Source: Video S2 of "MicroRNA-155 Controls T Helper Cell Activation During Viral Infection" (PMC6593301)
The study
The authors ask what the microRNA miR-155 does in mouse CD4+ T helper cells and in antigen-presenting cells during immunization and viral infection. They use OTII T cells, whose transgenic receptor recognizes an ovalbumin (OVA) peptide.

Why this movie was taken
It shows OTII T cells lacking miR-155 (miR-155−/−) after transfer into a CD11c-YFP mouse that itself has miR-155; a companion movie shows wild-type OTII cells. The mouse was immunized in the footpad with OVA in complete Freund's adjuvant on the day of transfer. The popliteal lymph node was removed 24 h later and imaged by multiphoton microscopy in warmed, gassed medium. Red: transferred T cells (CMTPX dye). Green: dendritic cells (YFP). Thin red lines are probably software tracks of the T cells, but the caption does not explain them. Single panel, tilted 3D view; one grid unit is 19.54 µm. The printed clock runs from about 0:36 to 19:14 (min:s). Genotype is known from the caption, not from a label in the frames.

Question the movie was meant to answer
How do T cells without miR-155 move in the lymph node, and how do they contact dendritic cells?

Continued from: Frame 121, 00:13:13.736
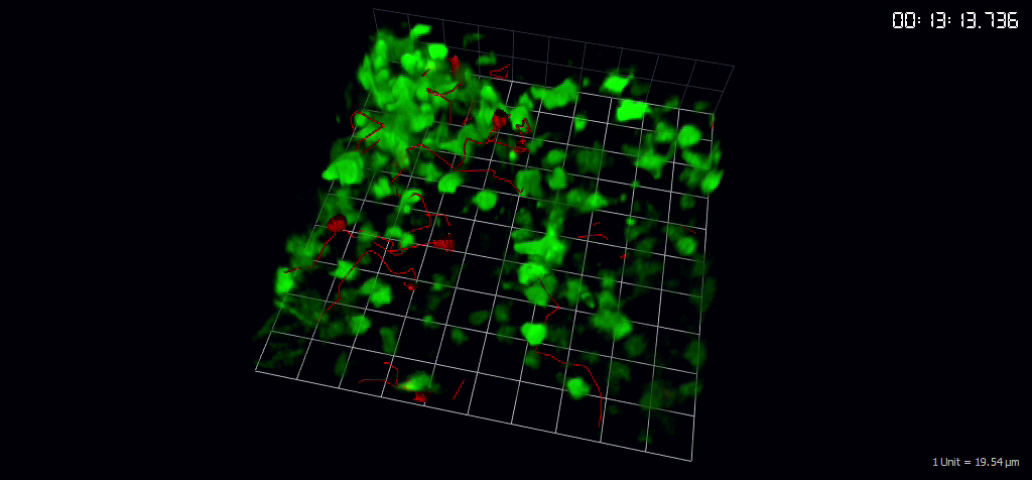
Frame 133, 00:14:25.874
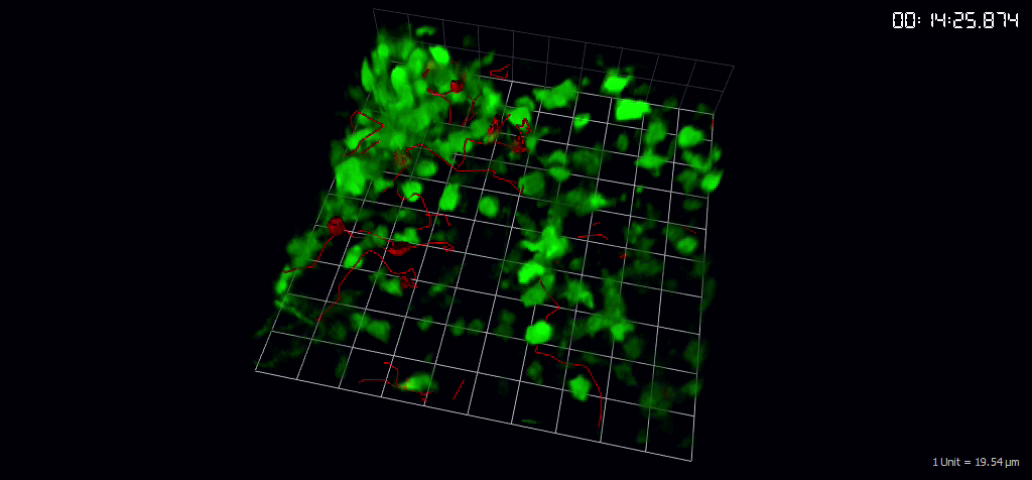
The slow T cell that had swung onto its path now runs, supporting the idea that it was repolarizing. This miR-155−/− cell covers about 10 µm, then 14 µm in successive 36-s steps (roughly 16, then 23 µm/min) and reaches a small dendritic cell's side, still elongated, so it need not be stopping there. By contrast, the T cell that braked after crossing a dendritic cell stays rounded and nearly still. Their neighbour shrinks no further; it becomes clear again near its old position as a dendritic cell shifts several micrometres to its side, a possible new contact.

In the cluster, the dimmed holder becomes clearer almost in place, favouring depth or reshaping over departure. The other flanking T cell shifts about 6 µm and stretches, perhaps loosening its hold. Within the dense region, another T cell makes one of the fastest runs of the movie, roughly 15-20 µm in 36 s along its path (about 25-30 µm/min), then stops within 1 µm and rounds up.

The T cell sliding around its dendritic cell in the sparser area fades almost entirely from view, so whether that contact ended is unknown.

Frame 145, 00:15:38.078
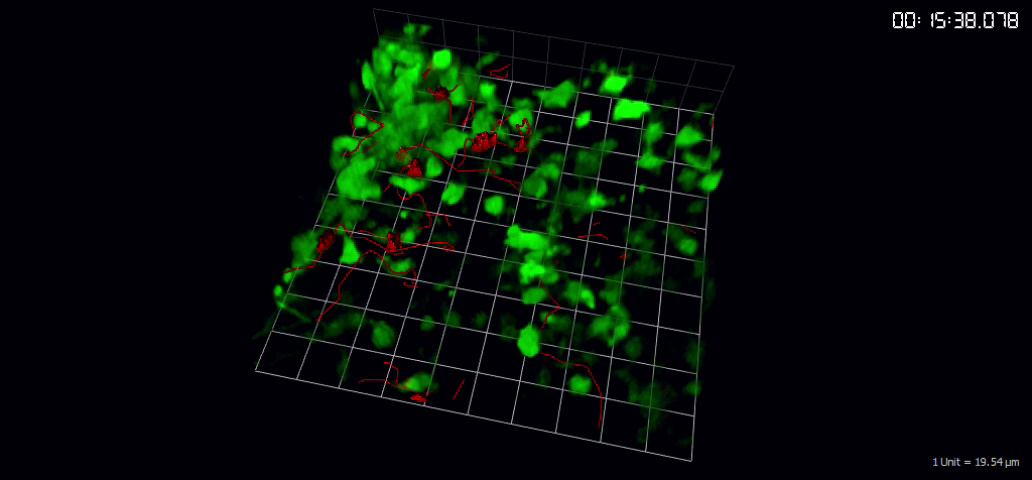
The miR-155−/− T cells are again trading runs for pauses, and one partner in the cluster gives up its hold. The flanking T cell that had stretched creeps a few micrometres, then lengthens along its path, ending about 9-10 µm from its start beneath another dendritic cell, so loosening probably led to detachment. The long-term holder barely travels, but stays a few micrometres short of the bright dendritic cell's body; it is clearly retained at the site, while what retains it is not shown.

On the crowded side, the recent runner shortens and moves only about 2-5 µm per 36 s beside its small dendritic cell, so its run did end there, at least briefly. The T cell that had braked instead stretches and moves off about 11 µm, showing that its stop was reversible. Their neighbour is lost as its dendritic cell flattens over the site.

A T cell emerges from the dense region and advances between two dendritic cells. Another becomes visible against a dendritic cell in the sparser area; if it is the lost slider, that contact may have persisted out of view.

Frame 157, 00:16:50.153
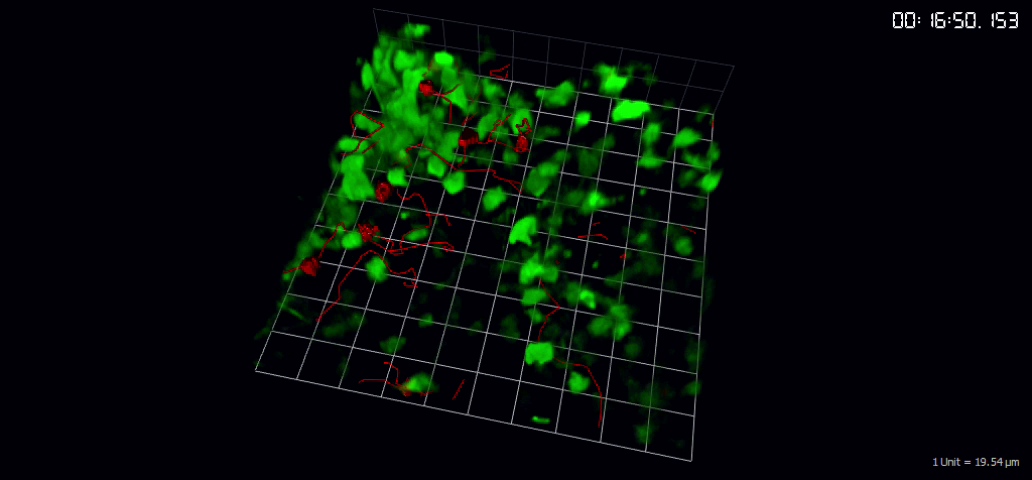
The miR-155−/− T cells keep exchanging dendritic partners, and two apparently use the same one in succession. On the crowded side, one T cell leaves a small dendritic cell and moves off about 7 µm per 36 s. Its T cell neighbour first stretches forward about 6 µm, then advances about 9 µm and rounds up against that same dendritic cell. Polarizing before the run and braking on arrival fit active scanning; whether antigen holds it there is not yet clear.

The T cell that emerged from the dense region shifts only a few micrometres, then probably darts 15-18 µm past a dendritic cell into the gap and rounds up, although a different cell rising through depth is possible.

In the cluster, the long-term holder stays put and looks larger again, so its shrinkage was not departure, though a slim gap still separates it from the bright dendritic cell. The detached partner keeps creeping at roughly 8 µm/min toward other dendritic cells. The T cell against its dendritic cell in the sparser area fades to a small remnant, leaving that contact unresolved.

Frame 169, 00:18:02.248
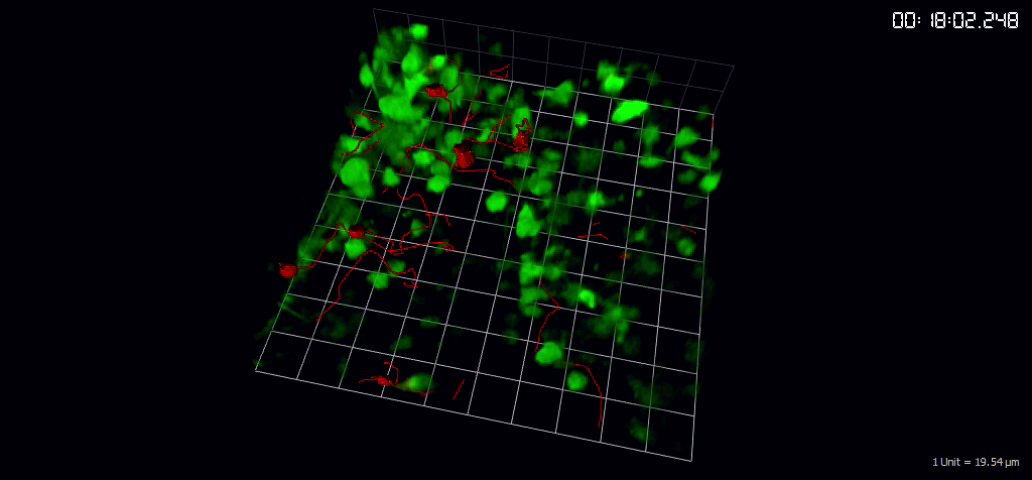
The miR-155−/− T cells still mix holding with slow crawling, and no fast runs show in this interval. The T cell that arrived at the small dendritic cell shifts about 3 µm across it, then barely moves and compacts as the dendritic cell reshapes beneath it. This contact has outlasted a passing touch, but 72 s does not establish antigen arrest. Its predecessor keeps leaving, at roughly 10 and then 7 µm/min, stretching and then rounding.

The long-term holder hardly travels, and by the end of the interval it meets the bright dendritic cell again in projection, either because the cells moved together or because one stretched to the other. Its former partner crawls about 8 µm, then 4 µm, and rounds up near other dendritic cells, without clearly docking. In the sparser area, a T cell reappears beside the dendritic cell and draws away as a thin, stretched body; if it is the slider, that long mobile contact is ending.

The T cell in the gap moves several micrometres to the dense flank, then is lost as the adjacent dendritic cell rounds up, so contact there remains unresolved.

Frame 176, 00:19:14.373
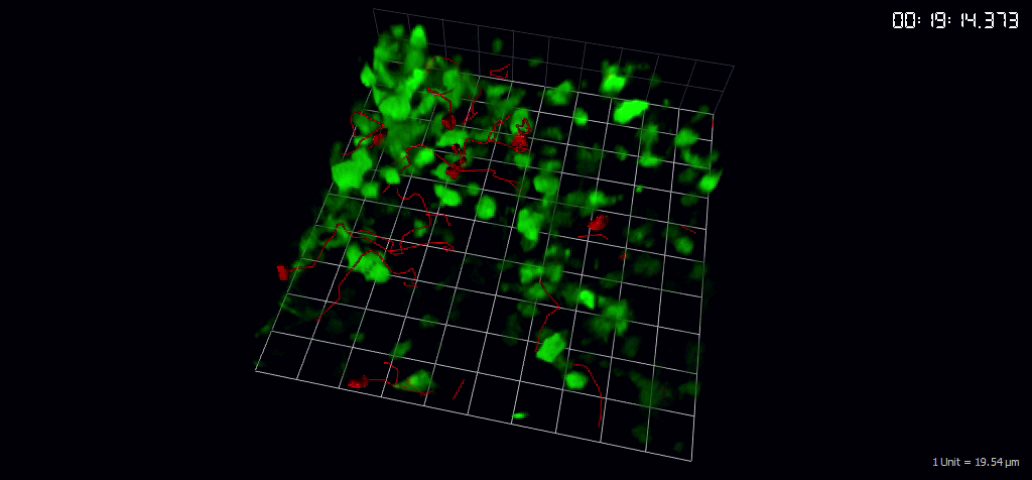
The miR-155−/− T cells end the movie still mixing fast runs, pauses and one durable stay, so the quiet last interval was not general arrest. A T cell in the dense dendritic region stretches and advances about 10 µm, then roughly 15 µm more (about 17, then 25 µm/min), and rounds up. Another becomes visible at the crowd's flank and moves some 10-12 µm inward, and a third appears on the sparser side, away from the bright dendritic cells, and drifts about 5 µm, probably rising from another depth.

The long-term holder still barely travels and again touches its bright dendritic cell in projection. Its former partner changes from rounded to drawn out as it creeps between dendritic cells.

On the crowded side, the T cell at the small dendritic cell dims and is lost as its partner shifts away to join a neighbour; release and depth movement both fit. In the sparser area, the stretched T cell draws clear of its dendritic cell by about 9 µm, then slows, so that contact has ended.

Loss of miR-155 thus abolishes neither crawling nor prolonged association; whether it changes their balance requires the wild-type movie.

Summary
In this draining lymph node, miR-155−/− OTII T cells search a crowded YFP+ dendritic cell network, probably by amoeboid crawling. From 0:36 to 19:14 they alternated short runs, at best about 25-30 µm/min, with rounded pauses, often beside dendritic cells; in nine T cells that could be followed, the median step was about 7 µm/min. The clearest crawler rounded one dendritic cell at 3:36-4:48, left it, paused at a second at 6:01-6:37, moved on and was lost by 9:37. On the crowded side, T cells stopped, elongated and ran again; two apparently used the same small dendritic cell in succession (14:25-16:50). At one bright dendritic cell, one T cell of an initial pair stayed within about 20 µm for the whole movie, while its partner left after 3:36, was back by about 7:49, and crept off again after 13:13. In the sparser area a T cell settled against a dendritic cell by about 6:01, was intermittently out of view, slid around it (10:49-12:01) and, if it is the same cell, drew away by 18:02. Dendritic cells reshaped and shifted throughout, so both partners influenced encounters. Cells passing through depth left several fates unresolved.

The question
The movie answers partly. miR-155−/− T cells crawl by stop and go, and most clear dendritic encounters are brief, about 0.5-2 min: the crawler near its first dendritic cell at 3:36 is far beyond it by 8:25. Some associations last longer. The long-term holder overlay or touched its bright dendritic cell for about 5.4 min (3:36-9:01), then stayed just below it, often across a gap of a few micrometres, until touching it again at 18:02-19:14. In other work, contacts of OT-II cells with peptide-loaded dendritic cells mostly exceeded 5 min, while polyclonal T cell contacts were shorter [PMC6682365]. So this one could be antigen-driven, but projection cannot prove membrane contact, and no antigen signal is shown.

The wild-type companion movie looks different: its T cells form clumps that mostly stay in place. About 4.5-5 min after a moment, T cells still cover only about 5% or less of a miR-155−/− T cell's former area, against roughly a quarter in the wild type. This fits shorter holding without miR-155. It is only suggestive: there is one node each, the wild-type field holds several times more T cells, which raises chance overlap, and some of its cells never move and may be dead.

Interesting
One bright dendritic cell kept one T cell nearby throughout and regained another (about 7:49, and again at 12:37 if that is the same cell). It may present more OVA peptide or attract T cells by chemokine. I am fairly sure of the retention and return, not of the cause. Calcium reporters in the T cells, MHC class II blockade and non-specific T cells as controls would test this.

On the crowded side, T cell paths converge and neighbours reuse positions (8:25, 14:25). Reticular fibres may guide them, or dendritic cells may simply leave few gaps. Confidence is moderate for convergence, low for guidance. Labelling the stromal network and comparing observed with simulated paths would help.

One dendritic cell near the sparse edge carries a patch with both CMTPX and YFP signal through most of the movie (0:36, 8:25, 14:25), including before any T cell reached it. Other dendritic cells just as bright in YFP show almost no CMTPX signal, so simple spectral bleed-through is unlikely. It may have taken up T cell membrane, debris or leaked dye; overlap with a T cell fragment in depth is also possible, so confidence is low. Single optical sections and a genetically encoded T cell label would separate these.

